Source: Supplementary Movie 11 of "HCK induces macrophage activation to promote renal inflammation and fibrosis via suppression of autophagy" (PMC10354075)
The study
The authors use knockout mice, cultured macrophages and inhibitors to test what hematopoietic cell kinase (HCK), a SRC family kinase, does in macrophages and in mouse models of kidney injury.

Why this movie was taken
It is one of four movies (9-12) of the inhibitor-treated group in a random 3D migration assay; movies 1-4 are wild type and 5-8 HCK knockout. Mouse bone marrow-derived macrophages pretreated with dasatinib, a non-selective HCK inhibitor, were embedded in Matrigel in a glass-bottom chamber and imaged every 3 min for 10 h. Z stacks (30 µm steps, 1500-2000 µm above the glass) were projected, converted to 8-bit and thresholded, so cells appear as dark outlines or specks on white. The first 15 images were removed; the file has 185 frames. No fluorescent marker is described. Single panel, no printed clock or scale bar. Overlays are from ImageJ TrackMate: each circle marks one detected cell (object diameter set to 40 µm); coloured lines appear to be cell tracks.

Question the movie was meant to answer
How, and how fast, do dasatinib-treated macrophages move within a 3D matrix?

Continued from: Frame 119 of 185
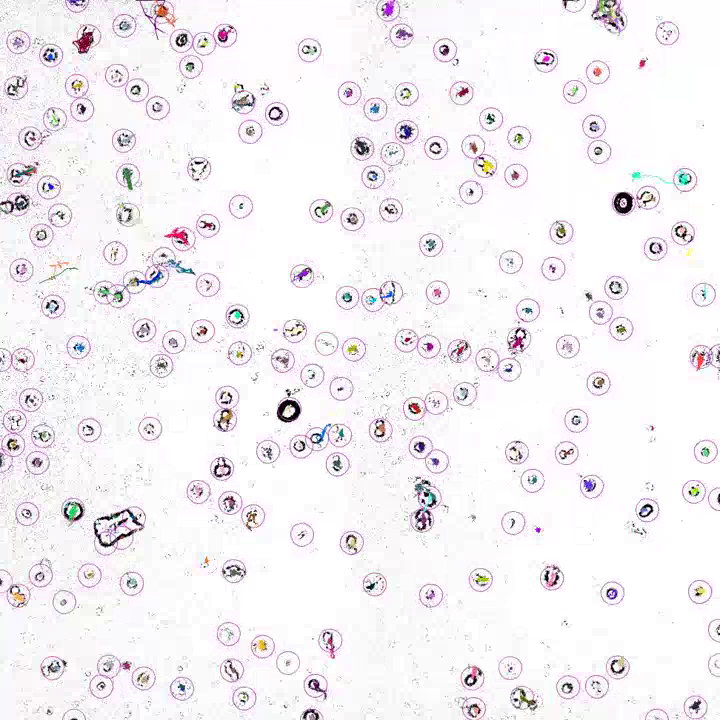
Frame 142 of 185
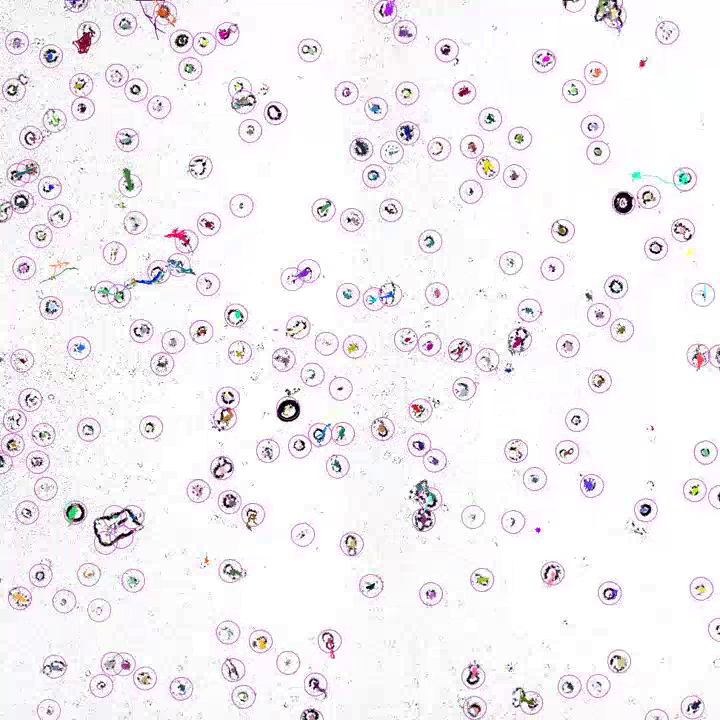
Most dasatinib-treated macrophages remain confined over these 69 minutes, and the cells that move do so in short, separate steps. The uppermost cell of the upper-left group goes back about 20 µm within 6 minutes, wobbles for most of the interval, and shifts another 10-15 µm along its track near the end, so polarity and traction still appear briefly without being sustained.

The cell on the short straight track stays at its starting end for nearly 50 minutes, apart from one excursion of about 20 µm that lasts a single 3-minute frame. It then jumps about 23 µm within one frame and stays near the far end. Jumps this abrupt and reversible fit one long body outlined first at one end and then at the other at least as well as travel. The late-arriving macrophage drifts another 15 µm or so in the first 9 minutes, then wobbles at its new site without returning, so its run was a real change of place or depth.

Near the upper centre, an elongated macrophage is finally detected as two adjacent objects, probably because its body has stretched or its outline has broken up; division is not evident. The lower-left body stays rounded and the formerly fast cell stays paused.

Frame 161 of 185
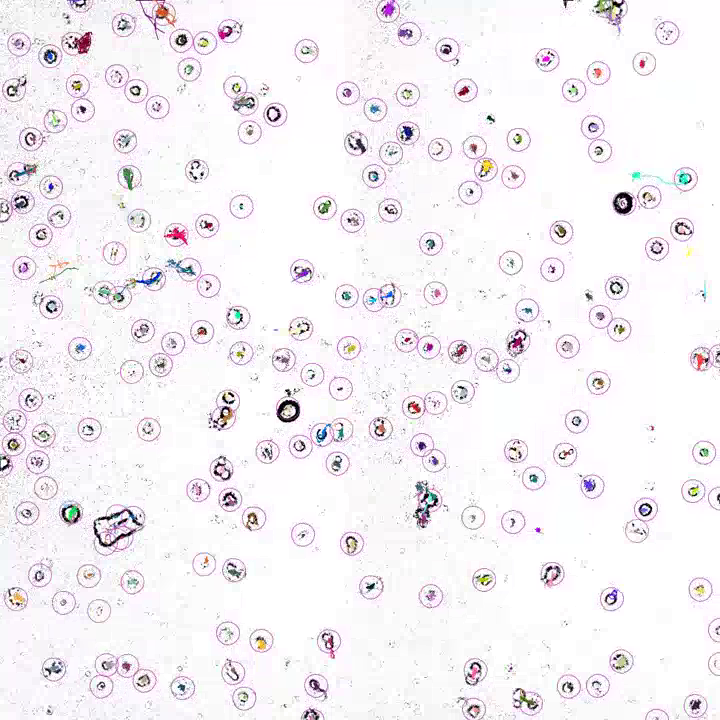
Most dasatinib-treated macrophages still hold their sites over these 57 minutes, and the few that move change position without building a persistent path. In the upper-left group, the uppermost cell advances in two stages, about 15-20 µm over the first 18 minutes and about 20 µm more after a pause, away from its lower neighbour, then partly recoils. The cell just above the group waits about 40 minutes, then steps roughly 20-25 µm in about 12. Long pauses, short steps and reversals suggest that actomyosin can still act but polarity or anchorage is not sustained.

The cell on the short straight track alternates between the two ends of its path, with one single-frame appearance at the far end before it settles near the start; a long body outlined at alternate ends remains a good explanation. Below the dense central body, a two-lobed macrophage rounds one lobe into a small ring beside the main body; a bleb, a touching cell or a division could each look like this.

The elongated macrophage that had split into two detected objects is one again within 9 minutes, which supports a broken outline rather than division. The lower-left body has now stayed rounded for over three hours. The formerly fast cell remains paused.

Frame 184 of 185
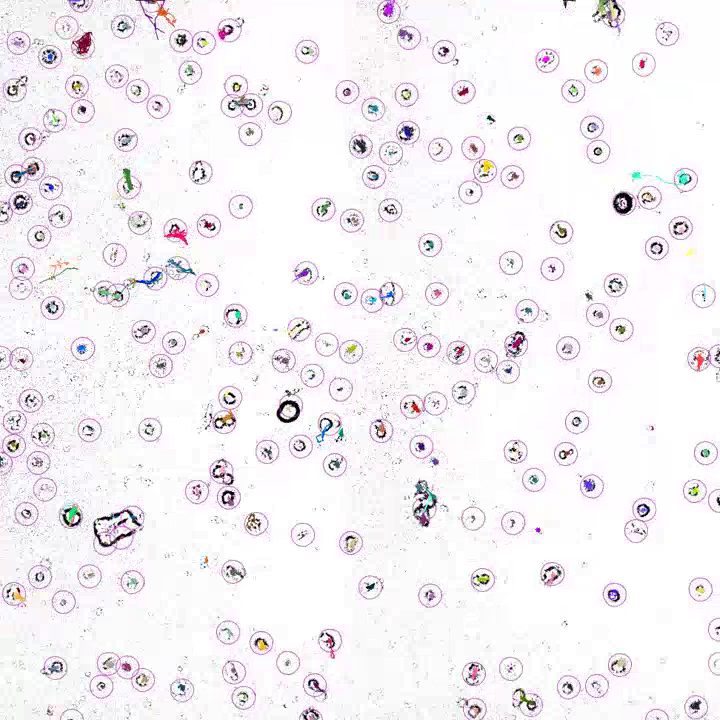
Dasatinib-treated macrophages end the recording much as they began, mostly confined, with a few still reversing direction. The cell on the short straight track first falls back to its starting end, then crosses about 29 µm to the far end within about 9 minutes and stays there. In the upper-left group, the uppermost cell returns about 20 µm toward its lower neighbour, which barely moves.

Near the dense central body, a macrophage shifts about 20 µm toward its neighbour, half of it within 6 minutes, and opens into a teardrop; the two are no longer detected separately, probably through contact or overlap. In the upper-left quarter, a body that already showed two lobes and had earlier been detected as two objects is again outlined as two adjoining rings, so two touching cells are likelier than a division. Below the dense central body, the small ring beside the two-lobed macrophage now projects toward the next cell.

The lower-left body stays rounded and the formerly fast cell paused. Over about nine hours, motility survives as sporadic steps and rare bursts with little net travel. Wild-type and knockout macrophages filmed in the same assay look similarly confined, so this picture alone does not show an effect of lost HCK signalling.

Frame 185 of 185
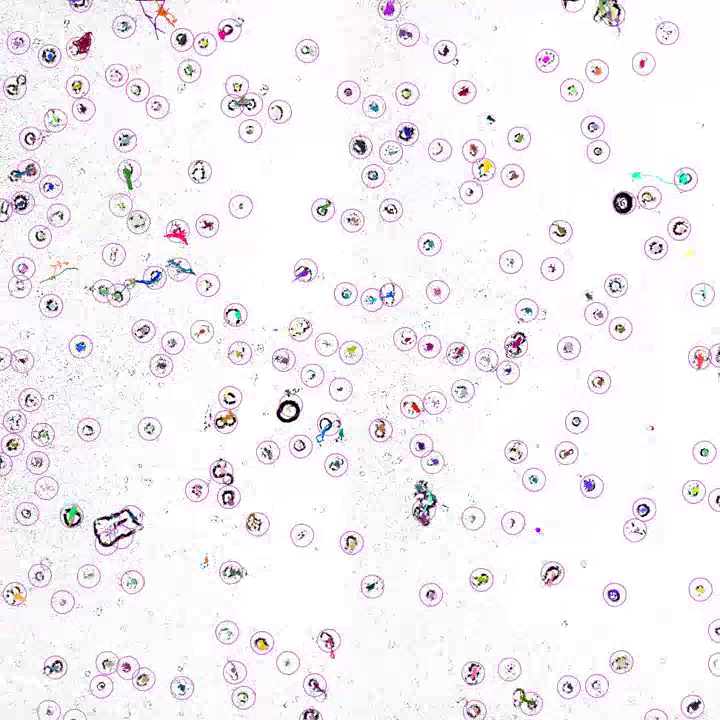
Most dasatinib-treated macrophages stay confined over these last 3 minutes: the upper-left group hardly moves, the lower-left body stays rounded, and the formerly fast cell stays paused. The exception is the cell on the short straight track, which is suddenly outlined at the other end of its path, away from the late-arriving macrophage. Its outline shifts with its circle by about 27 µm, or 9 µm/min if it is real travel.

That would undo the last advance and could be rapid sliding or recoil along a pre-opened passage. However, the same two positions have been swapped within single frames before, so the cell is at least as likely to be a long body lying along the track, with first one end and then the other outlined after thresholding. That weakens my reading of its earlier shuttling as true travel. The late-arriving macrophage keeps its position, and the faint object beside the track is detected again where it first lay, so the gel around them has not shifted.

The recording therefore ends with little net migration.

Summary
Macrophages migrate through matrix by coupling actin protrusion and actomyosin contraction to adhesions and to space in the gel. In other work, HCK supports the mesenchymal mode but is dispensable for amoeboid squeezing [PMC4594015]. Here, most dasatinib-treated macrophages stayed within about one cell width for 9.2 h (frames 1-185), while the dense bodies held position. About 85% of cells followed for at least 3 h kept within 20 µm, with a median excursion of about 9 µm.

A minority moved in short steps of 10-30 µm, often at 1-3 µm/min while moving, separated by long pauses and often reversed. One rounded cell travelled about 80 µm at roughly 105-129 min, peaking near 9 µm/min, then stayed put to the end. A faint, tailed cell near the top edge covered about 85 µm at roughly 93-120 min. A cell that came into view at 315 min moved about 32 µm around 350 min. One upper-left cell alternated between two sites about 25 µm apart. The lower-left body extended and contracted repeatedly until about 237 min, compacted by 273 min and remained rounded.

Some force generation therefore survives treatment, without lasting net travel. Why is inferred, because adhesions, actin and matrix were not visible.

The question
The movie answers this partly. Most cells move hardly at all: comparing frames 1, 35, 73, 119 and 185 shows the same cells at nearly the same sites, and cells followed for most of the recording end a median of about 4 µm from where they began. The motile minority takes brief, reversible steps (frames 57-75, 142-184), with rare faster runs (frames 32-44 and 117-119). The largest burst was by a rounded cell, favouring amoeboid movement or sliding, but another cell moved with a trailing tail, so elongated migration also occurs.

The movie does not show that dasatinib causes the confinement. Measured the same way, median excursion was about 9 and 4 µm in two wild-type movies, 7 and 9 µm in two knockout movies, and 9 µm in this and one other dasatinib movie. The gel, or cells recently embedded in it, may confine all groups, and outline flicker could hide modest differences in speed. Dasatinib also inhibits other kinases, and pretreatment may wear off. Sizes rest on the 40 µm circles and omit vertical movement.

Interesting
Rapid runs by rounded and by tailed cells (frames 32-44) could mean that both amoeboid and elongated modes survive treatment. The displacements are fairly certain, the modes uncertain. Imaging labelled actin and fluorescent gel or beads at intervals below one minute would separate active migration from slippage.

Some cells alternate between two positions along one line (upper-left cell, frames 1-75; short-track cell, frames 73-185). They may reuse a loosened passage, or polarity may flip between opposite ends. Confidence is moderate for the upper-left cell and low for the short-track cell, which repeatedly switches ends within one frame and may be one long body outlined at alternate ends. A membrane label with matrix reflection imaging and a protease inhibitor could test this.

The lower-left body stopped reshaping after about 237-273 min. This could reflect lasting loss of anchorage, declining viability or end-on tilting; confidence in the mechanism is low, and its identity as a macrophage is unconfirmed. Macrophage and viability markers, finer z sampling and drug washout would help.

